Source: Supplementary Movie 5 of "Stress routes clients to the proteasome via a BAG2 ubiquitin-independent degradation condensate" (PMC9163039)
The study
The authors study BAG2, a co-chaperone that works with Hsp70, in cultured human SH-SY5Y neuroblastoma cells. They use live confocal imaging to ask how BAG2 is distributed in the cell, spread through the cytoplasm or gathered in condensates, under various treatments, and how this relates to its client protein Tau, which binds microtubules.

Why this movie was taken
It tests a drug that depolymerises microtubules, vinblastine (5 µM according to the methods). The cells are described as stable SH-SY5Y cells expressing clover-BAG2 (green) and ruby-Tau (red). The large upper panel is the merge; the two small lower panels show ruby-Tau alone (left) and clover-BAG2 alone (right). The printed clock (h:min:s) runs from 0:00:00 to 1:09:12, about 69 min. Scale bar 10 µm. Live imaging was done at 37 °C and 5% CO2. The exact moment of drug addition relative to the first frame is not stated.

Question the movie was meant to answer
Do the distributions of BAG2 and Tau change over time during vinblastine exposure, and if so, how, when and where in the cell?

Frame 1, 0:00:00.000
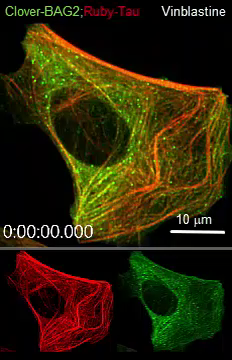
This flat, spread neuroblastoma cell still has an extensive microtubule network, and ruby-Tau lies along it as fine filaments and thick bundles, the heaviest following the concave cell edge and others bending sharply through the broad lamella. Tau binds the microtubule lattice, stabilises it and, when overexpressed, tends to bundle it, which probably explains these cables. A few filaments cross the dark oval of the nucleus, presumably running just above or below it.

Clover-BAG2 is mostly spread through the cytoplasm and largely excluded from the nucleus. It is also gathered in many small puncta, densest around the nucleus and in the adjoining narrow end of the cell. Some BAG2 signal follows Tau-bearing fibres, suggesting a pool near microtubules, though overlap at this resolution does not prove binding. BAG2 is known to regulate Hsp70's nucleotide cycle and inhibit the ubiquitin ligase CHIP, influencing the fate of clients such as Tau.

Vinblastine binds tubulin and, at micromolar doses, disassembles microtubules, and in other cells it can drive tubulin into paracrystals. The experiment therefore asks where Tau goes when its scaffold is lost, and whether BAG2 redistributes or condenses. Because the time of drug addition is unknown, these puncta cannot be called an untreated baseline, but microtubule loss is not yet extensive.

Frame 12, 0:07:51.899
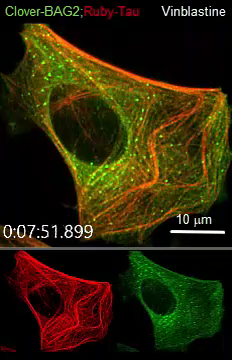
The Tau-bearing microtubule network is being remodelled but not yet lost. The first three minutes repeat a single image, so they do not show a quiet cell; the change arrives in fresh images at about 4 and 7 min. The streaks of BAG2 and Tau below the nucleus shorten and break up, leaving BAG2 closer to the nucleus and the narrow cell corner poorer in BAG2. Fine Tau filaments also weaken in the lower lamella and the thin extension beside the nucleus. The thick Tau cables persist: the kinked one and the one near the far margin swing about 1 µm toward the nucleus and keep their bends, as if drawn inward. Bundled, Tau-coated microtubules probably resist vinblastine longer than single ones, but a slight focus shift could also explain some of the lost streaks.

The same corner pulls inward and leaves a thin strand outside the new edge, likely a retraction fibre. In other cells, microtubule disassembly releases GEF-H1, which activates RhoA and actomyosin contraction (PMC7399486); that may be starting here, but nothing in this movie reports it.

BAG2 puncta persist, in about the same number and brightness, and Tau shows no obvious matching puncta.

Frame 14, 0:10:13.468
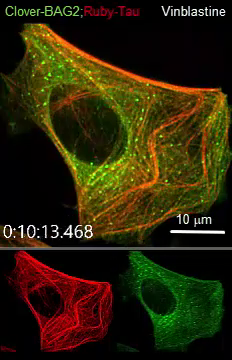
No fresh view of the cell appears in these 2 min 22 s: the movie holds the image that first came up at 7:05 while its clock runs on. Tau on the same cables and fine filaments, BAG2 puncta in the same places and the corner at the same edge are therefore one observation repeated, and even individual puncta that should jiggle in living cytoplasm match one for one.

The stillness says nothing about whether the Tau-coated bundles are withstanding vinblastine, whether the contraction has paused, or whether BAG2 is condensing or dispersing. It also leaves unresolved whether the earlier loss of streaks below the nucleus was disassembly or a focus shift.

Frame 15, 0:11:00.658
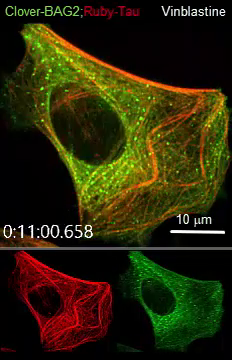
Tau-bearing microtubules now appear to be thinning out, with fine fibres going before thick bundles. The kinked cable is thinner and its upper arm splits into separate strands, while its lower arm fades before reaching the cell corner. Tau filaments also weaken over the nucleus and in the thin extension beside it. The cable along the concave edge barely changes, which fits bundled, Tau-coated microtubules resisting vinblastine longest.

Below the nucleus, BAG2's streaks give way to a denser field of distinct puncta, and the perinuclear cytoplasm brightens. BAG2 may be condensing as its fibre-associated pool is released, but puncta could also be gathering there or entering focus. A shift to a higher focal plane would likewise dim fine filaments near the substrate, so loss of polymer is not proven.

The thin strand outside the corner is gone, perhaps retracted. So much change after apparent stillness strengthens the suspicion of a repeated image; it may have built up over longer than 47 s.

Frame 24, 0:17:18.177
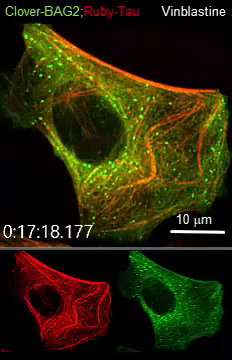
The microtubule network is thinning from the cell's thin periphery inward. Fine Tau filaments fade further in the lower lamella and in the extension beside the nucleus, while the fine, curved ones below and over the nucleus remain. The edge cable persists and the kinked cable thins slightly as its upper arm splays, suggesting gradual unbundling. Vinblastine may clear sparse peripheral microtubules first, or the thin lamella may be drifting out of focus; Tau signal there also drops overall.

BAG2 is rearranging without clearly coarsening. The haze and crowded puncta below the nucleus dim, while bold puncta stand out against the nuclear edge, in the narrow end, in the extension and across the lamella. Their number and size hardly change, so neither fusion nor growth from the diffuse pool is established, and a focus shift could replace one set of puncta with another. Tau does not visibly join them. A small bulge beside the nucleus could reflect contractility, but that is a guess.

All this appears in one step at about 14 min, between held images, so true rates are unknown.

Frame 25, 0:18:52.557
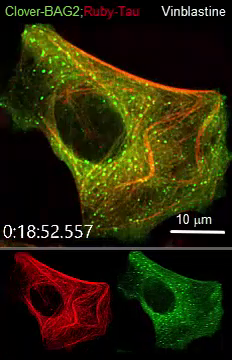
Tau-bearing microtubules are breaking down across the lamella. The fine, curved filaments below the nucleus, clear in the previous image some three to five minutes earlier, give way to grainy haze, those in the far lamella thin out, and the fibre along the lower margin fades over part of its length. Soluble tubulin and released Tau would produce such haze. However, faint filaments now show at the nuclear rim, so a focal shift probably contributes. The thick cables persist: the edge cable is unchanged, while the kinked one thins and its lower arm shortens, as if losing polymer or anchorage, and the far-margin cable shifts slightly inward.

BAG2 puncta become bolder: the number standing out strongly rises by roughly 40%, mostly beside and below the nucleus, where they scatter more evenly instead of crowding along fibres. They are no larger than before, so condensation from the diffuse pool, better focus or brighter display are all possible. More also appear at the outer margin of the thin extension, which spreads outward. Losing tracks could let condensates disperse, but individual puncta cannot be followed. Tau still does not visibly join them.

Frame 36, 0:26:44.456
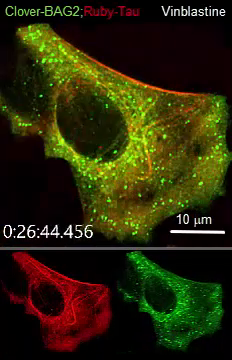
The microtubule network is now coming apart, and Tau is moving from polymer into the soluble cytoplasm. By about 22 min the fine filaments of the lower lamella have given way to diffuse Tau. By about 25 min the thick cable near the far lamellar margin is also gone, and the kinked cable is reduced to a thin remnant. The concave-edge cable survives but is thinner. Diffuse Tau refills the lamella as fibres vanish while the nuclear outline stays crisp, so focus alone is a poor explanation. Fine filaments clearly go before thick cables, with bundling probably delaying disassembly.

As its cable thins, the concave edge begins to draw in, by about 1 µm. The bulge beside the nucleus grows into a blunt lobe. Both fit altered contractility or adhesion, though neither is labelled.

BAG2 puncta persist and look bolder, crowding beside the nucleus, in the narrow end and toward the lamellar margins. They evidently do not need an intact network to remain. Coarsening is plausible, but no fusion is visible, and Tau does not visibly gather in them. Change again comes in steps, so rates remain uncertain.

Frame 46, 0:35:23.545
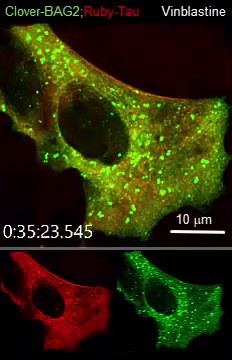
Tau has now lost nearly all of its visible microtubule scaffold. The kinked cable shrinks to a short, straight remnant by 29 min, is barely visible by 32 min and is gone by 35 min. The concave-edge cable, the most resistant, thins to a faint line, while Tau spreads almost evenly through the cytoplasm, as expected when vinblastine removes polymer. No obvious tubulin paracrystals appear, though tubulin itself is unlabelled.

As that last cable fades, the concave edge retracts by nearly 2 µm, faster than before. The cable may have braced the edge, or microtubule loss may have raised contractility; the movie cannot separate these.

BAG2 puncta are no more numerous but become slightly larger and more separate, especially beside the nucleus, in the narrow end and in the lower lamella. Fusion or growth from diffuse BAG2 could explain it, perhaps as lost tracks let condensates meet, but no merger is resolved. Diffuse BAG2 brightens as well, so display scaling may contribute. Tau still does not visibly join them.

The nuclear rim folds inward by 29 min and partly smooths by 35 min, while the lower cell margin becomes scalloped. Both probably reflect a changed balance between microtubules, actomyosin and adhesion.

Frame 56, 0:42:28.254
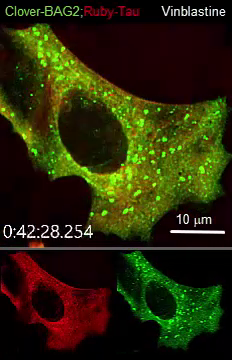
With almost no microtubule polymer left to carry Tau, the cell is drawing in and repositioning its contents. The last concave-edge cable fades until it barely stands out in the Tau signal, and Tau stays diffuse. That edge retracts by about 1.5 µm, the gap between the lobe and lower lamella rounds into a smooth arch, and the lamellar corners stay pointed. Arcs between fixed points are typical of actomyosin tension pulling against adhesions, though neither is labelled.

The nucleus moves roughly 1.5 µm toward the lower lamella while the far corners hardly move, so this is not simple stage drift. Microtubules and their motors help position nuclei in many cells, so lost anchorage or uneven contraction could explain it.

BAG2 condensates remain abundant, rounder and better separated, and the crowd beside the nucleus loosens. Some in the lower lamella are elongated or paired, but fusion is not resolved, and Tau still does not visibly concentrate in them. The changes appear in two abrupt steps, so their rates remain uncertain.

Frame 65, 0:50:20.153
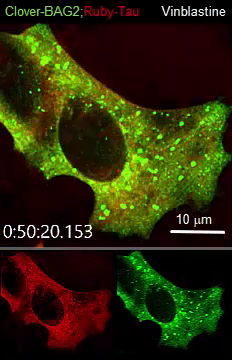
With the microtubule scaffold gone, the cell keeps reshaping. The concave edge draws in by about 1.6 µm and its last Tau line merges into diffuse signal, while the nucleus shifts again, by roughly 1.3 µm, toward the lower lamella. The thin extension beside the nucleus does the opposite: its outer margin moves outward by about 1 to 2 µm and becomes spiky, and BAG2-rich cytoplasm fills it. Uneven actomyosin tension could squeeze cytoplasm there, or the margin may be spreading on new adhesions; neither is labelled. The Tau-rich streak between nucleus and extension also blurs into a broader haze.

BAG2 condensates now form bigger, irregular groups, notably in the narrow end and lower lamella, where several seem to touch. Contraction could be crowding them together. Their lumpy outlines suggest clustering or incomplete fusion, but no merger is caught, and overlap in depth could look the same. Tau still does not visibly concentrate in them.

The changes come in two abrupt steps, so rates remain uncertain.

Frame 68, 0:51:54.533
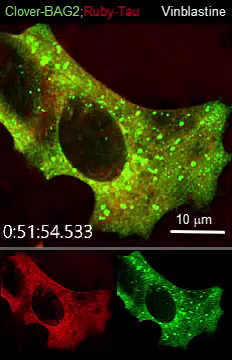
The cell shows no visible change over these 94 s because the movie holds one image while its clock runs. Within that image Tau is diffuse with no filaments regrown, which is expected while vinblastine keeps tubulin from reassembling, and BAG2 condensates are abundant without Tau visibly gathering in them.

The stillness is therefore no evidence that the reshaping has paused. Even the smallest BAG2 puncta and the touching group in the lower lamella match one for one, although free condensates in living cytoplasm would normally jiggle over this time. The touching condensates get no real test here. In an untreated cell of the same study (Supplementary Movie 1), touching BAG2 condensates take several minutes to merge and round up, so unchanged outlines over 94 s could not have told stiff bodies from merely slow-fusing or clustered ones.

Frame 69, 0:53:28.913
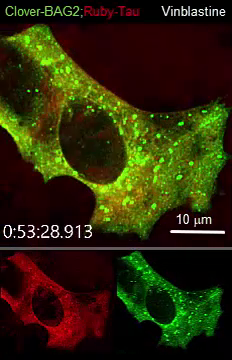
The cell is still slowly drawing in, and its BAG2 condensates move only locally. Many can now be matched individually in the lamella, with most displaced by about 0.5 µm or less, so my earlier statement that individual puncta cannot be followed does not hold here. This suggests they sit in crowded or actin-rich cytoplasm rather than travelling far, as expected without microtubule tracks. Near the nucleus a horizontal pair gives way to two elongated bodies stacked end to end, and in the lower lamella two separate condensates give way to a touching trio. The neighbouring trio stays separate, so contact is common but fusion remains unseen.

Tau stays diffuse, without rebuilt cables or clear enrichment in condensates. The concave edge moves inward by about 0.5 µm, and Tau dims by about 15 to 20% in the cytoplasm beneath it and in the far lamella, with little loss of BAG2, perhaps through thinning or refocusing. At the lower lamellar margin, a faint broad lobe becomes narrower and sharper, containing both proteins. Local retraction around an adhesion could produce this, though refocusing could contribute.

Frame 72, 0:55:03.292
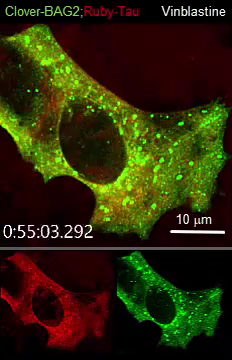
The cell shows no visible change over these 94 s. Tau stays diffuse with no cable rebuilt, as expected while vinblastine holds tubulin out of polymer. BAG2 condensates remain abundant, and the concave edge, the nucleus and the narrowed lobe at the lower lamellar margin all keep their shape and place.

Taken literally, contraction has paused and the condensates are locked in place. More likely the movie is repeating an image again, since even small BAG2 puncta and the fine grain of diffuse Tau match one for one, and soluble Tau should fluctuate between separate scans. The elongated pair beside the nucleus and the touching trio in the lower lamella look unchanged, but this is no evidence that they resist fusion. It also means the local displacements noted at 53:28 cannot be turned into speeds, because the real time between distinct images is unknown.

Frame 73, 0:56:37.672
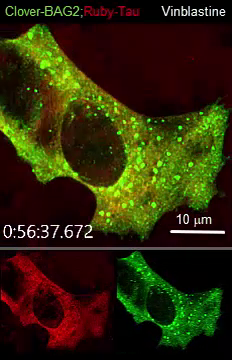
The cell keeps contracting and shifting its contents without a visible microtubule network, and its BAG2 condensates stay distinct. The concave edge draws in by roughly 0.7 µm and the nucleus moves about 0.5 µm toward the lower margin, continuing earlier trends and consistent with persistent, unlabelled actomyosin tension.

Many lamellar BAG2 bodies look rounder and more discrete. Where a trio touched below the nucleus, two separate round bodies now lie, while the neighbouring trio remains. Going from three to two could mean that two fused, that one left, or that the focal plane moved; round outlines suit liquid-like condensates but do not prove fluidity. Tau stays diffuse without visibly joining them, and its level in the far lamella holds steady after the drop just before.

The narrow lobe at the lower lamellar margin becomes broad and ragged again, and the extension's sharp corner turns blunter. My suggestion of local retraction around an adhesion at 53:28 is therefore weakened; the margin probably fluctuates, or refocusing alters its outline.

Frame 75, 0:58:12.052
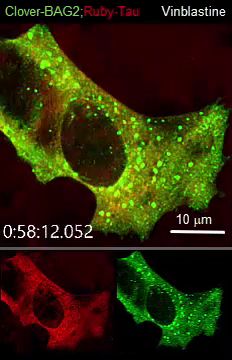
The cell shows no visible change over these 94 s. Tau stays diffuse with no filaments regrowing, and BAG2 remains in discrete condensates. The concave edge, the nucleus and the ragged lower margin all hold their places, so the contraction seen just before does not visibly continue.

This is probably another repeated image rather than a real pause. The smallest BAG2 puncta and the grain of diffuse Tau match one for one, so the stillness says nothing about condensate stiffness or the rate of contraction. The surviving trio near the lower margin keeps its spacing, but that is no test of whether its members would fuse.

The held image does show small dark gaps in the Tau signal along the nuclear rim nearest the concave edge, a region where BAG2 puncta also lie. Vesicles or Tau-poor condensates could leave such gaps, but a one-to-one match with BAG2 cannot be established at this resolution.

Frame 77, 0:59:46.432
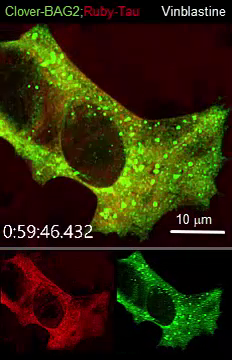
The cell resumes drawing in, and its BAG2 condensates become more crowded where cytoplasm narrows or abuts the nucleus. The concave edge retracts by about 0.5 µm, less than in earlier steps, and forms a sharper bend near the nucleus, while the nucleus hardly moves, so its earlier drift does not clearly continue. Persistent actomyosin tension could explain this, though neither actin nor myosin is labelled.

The spaced BAG2 trio near the lower margin gives way to a lumpy, touching cluster, and irregular clumps strengthen at the lower nuclear edge and in the narrow end. Compression of the cytoplasm may press condensates together. Their separate outlines argue for clustering over completed fusion, but overlap in depth remains possible. In the far lamella, small BAG2 puncta stand out in a nearly straight row, where a fainter straight line already lay at 50 and 53 min. That suggests an actin bundle or membrane fold beneath them rather than a new alignment; Tau shows no clear cable there.

Tau remains diffuse, without evident recruitment to the clusters. The change appears in one step after a held image, so its speed is unknown.

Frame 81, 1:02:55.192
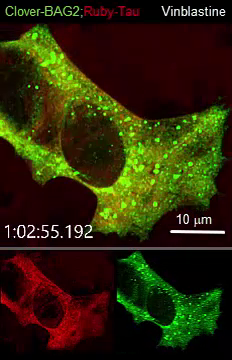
The cell shows no visible change over these 3 min 9 s. Tau remains diffuse with no filaments regrowing, as expected while vinblastine keeps tubulin out of polymer, and BAG2 stays in discrete condensates without visible Tau enrichment. The sharpened bend in the concave edge, the nucleus and the ragged lower margin all hold their places.

Taken literally, contraction has stopped and the clustered condensates near the lower margin touch for three minutes without rounding up, which would suggest stiff or gel-like bodies. That reading is not safe: the smallest BAG2 puncta, including the row in the far lamella, and the fine grain of diffuse Tau again match one for one, so the movie is probably holding one image. The interval therefore adds no real evidence about condensate fluidity, whether the row follows a stable structure, or how fast the cell is contracting.

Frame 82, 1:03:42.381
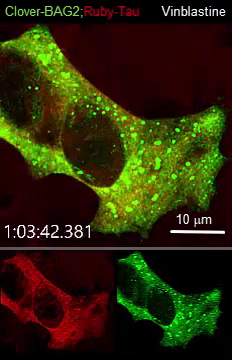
The cell keeps retracting at its edges, and its BAG2 condensates rearrange locally. The arch between extension and lower lamella deepens by about 0.5 µm, and the extension's lower corner draws in by about 1 µm, while the nucleus hardly moves. This fits continued, unlabelled actomyosin tension, and partly undoes the extension's earlier outward movement. The main concave edge retracts only about 0.3 µm, so its retraction is slowing.

The touching BAG2 cluster near the lower margin gives way to a short chain of rounded bodies, shifted about 1 µm toward the nucleus, and nearby bodies look larger and more oval. Partial fusion would fit, as would reshuffling or a focus change; no merger is caught. The clump at the lower nuclear edge blurs into brighter haze. The straight row in the far lamella no longer stands out, so whatever aligned those puncta has either shifted or left the focal plane.

Tau stays diffuse without visible condensate enrichment. A patch of far lamella darkens, mainly for BAG2, probably through refocusing or local thinning. The dark oval beyond the Tau haze sharpens, possibly a second nucleus, though no DNA marker confirms this.

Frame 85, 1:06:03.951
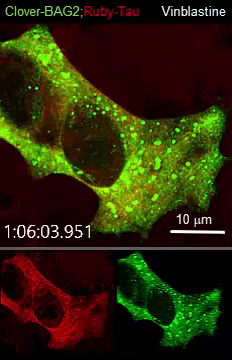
The cell shows no visible change over these 2 min 22 s. Tau stays diffuse, with no filaments regrowing while vinblastine is present, and BAG2 remains in discrete condensates that Tau does not visibly join. The deepened arch, the extension's drawn-in corner and the nucleus all hold their places.

Taken literally, the short chain of rounded BAG2 bodies near the lower margin keeps its necks for over two minutes, which would suggest slow-fusing, viscous or gel-like condensates, or droplets that merely touch. That inference is unsafe, because the smallest BAG2 puncta, even the bright pair within the neighbouring dark oval, and the fine grain of diffuse Tau match one for one, so the movie is probably holding one image again. Whether the chain was caught partway through fusion therefore stays open, and the stillness does not show that edge retraction has ended.

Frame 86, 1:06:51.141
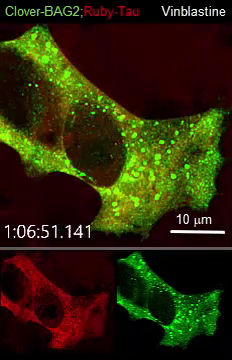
BAG2 condensates are still changing neighbours, and some contacts now look reversible. An elongated lamellar body beside the nucleus gives way to two distinct bodies stacked end to end, so it was probably a touching pair rather than one fused condensate. In the chain near the lower margin, the uppermost body now stands apart and round, weakening my suggestion of partial fusion there. Nearby, two separate bodies give way to a lumpy joined cluster. The narrow-end clump looks more compact and round, which fusion could explain, but no merger is caught and refocusing could regroup overlapping bodies.

Toward the far margin, fine-grained BAG2 signal strengthens and the notch beside the outer lobe becomes shallower. Thin lamella may be spreading or refilling, or the focal plane may have dropped toward the substrate. Edge retraction therefore is not uniform, and the main concave edge barely moves.

Tau stays diffuse, with no rebuilt filaments or visible enrichment in BAG2 condensates.

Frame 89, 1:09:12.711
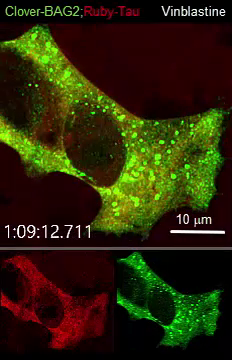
The cell shows no visible change over these last 2 min 22 s. Tau stays diffuse, with no filaments regrowing, and BAG2 stays in discrete condensates that Tau does not visibly join. Tau looks grainier when shown alone but not in the merge, so this is probably compression rather than aggregation. Since even the smallest BAG2 puncta match one for one, the movie is probably holding one image, and the unchanged stacked pair and joined cluster say nothing about fluidity or fusion.

Across the movie, Tau clearly moves from microtubules into the soluble cytoplasm, fine filaments first and bundles by about 35 to 50 min, as expected when vinblastine removes its scaffold. BAG2 does not follow it: its condensates outlast the network and appear bolder and better separated, though growth by fusion is never caught. Without a precise drug-addition time or an untreated cell, this cannot show whether vinblastine caused the BAG2 change.

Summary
Tau binds and, when overexpressed, tends to bundle microtubules; BAG2 works with Hsp70 on clients including Tau. At 0:00, Tau lies on fine filaments and thick cables, while BAG2 is diffuse, partly fibre-associated and gathered in many small puncta. Fine filaments thin first in the lower lamella and extension, from the first minutes, and have gone from the lower lamella by about 22 min. Between about 22 and 35 min the lamellar cables disappear and Tau becomes diffuse; the concave-edge cable fades last, by about 50 min. This fits vinblastine removing Tau's scaffold, with bundles resisting longest. BAG2 condensates outlast the network: more stand out from about 19 min, and by 51:54 they look larger, rounder and better separated. They later shift locally and change contacts, but no fusion is caught. Meanwhile the concave edge retracts by roughly 7 to 8 µm. The nucleus first drifts about 1.5 µm away from the lower lamella until about 28 min, then moves about 4 µm toward it by about an hour. Both probably reflect rebalanced actomyosin tension, which is unlabelled. The 89 frames hold only 20 distinct images, one about every 3.5 min, so rates are coarse and faster events are missed.

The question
Partly. Both distributions change. Tau's answer is clear: filaments at 0:00, surviving cables at 18:52 and diffuse cytoplasm at 51:54 through 1:09:12. BAG2 loses its visible fibre-associated streaks. Its total number of round puncta rises only modestly, but those standing out strongly roughly double between 14 and 33 min, especially beside the nucleus and in the lamella, and their displayed diameter grows from about 0.8 to 1 µm between about 14 and 50 min. Tau shows at most a very slight excess in them. Diffuse BAG2 brightens by nearly half too, so condensate contrast against the surroundings hardly rises, and the Tau background also climbs. Growth is likely, but display rescaling, cell contraction and focus prevent firm measurement. The study reports more condensate-positive cells with vinblastine across about 550 cells per condition. This movie alone, with one cell, no vehicle control and unknown drug timing, cannot show cause; baseline also varies, since another cell in the study is almost free of puncta before sucrose (Supplementary Movie 2).

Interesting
First, most concave-edge retraction (about 7 of 7.7 µm) comes after 18:52. It is fastest from about 30 to 57 min, as the edge cable fades, and slows after an hour. The cable may brace the edge, or microtubule loss may activate RhoA through GEF-H1 (PMC7399486). The timing is moderately secure, the cause speculative. Inhibit ROCK or deplete GEF-H1 during vinblastine, and image actin and tubulin.

Second, BAG2 condensates touch and apparently separate (59:46 to 1:06:51). In Supplementary Movie 1, touching BAG2 condensates merge over several minutes, and in other cells BAG2 condensates both fuse and divide (PMC13142436), so these may be slow-fusing liquids rather than stiff bodies. Confidence is low, because images 3.5 min apart can miss mergers and focus interferes. Fast three-dimensional imaging and photobleaching of single condensates would test this.

Third, a second dark oval bordered by BAG2-rich cytoplasm takes shape by about 25 to 28 min beside the nucleus, where a thin, Tau-filamented extension lay at 0:00; that side of the cell then spreads outward by several micrometres. It could be a neighbouring cell's nucleus, a second nucleus of this cell or a vacuole. Its appearance is clear, its identity unknown. DNA and membrane dyes with a wider field would decide.

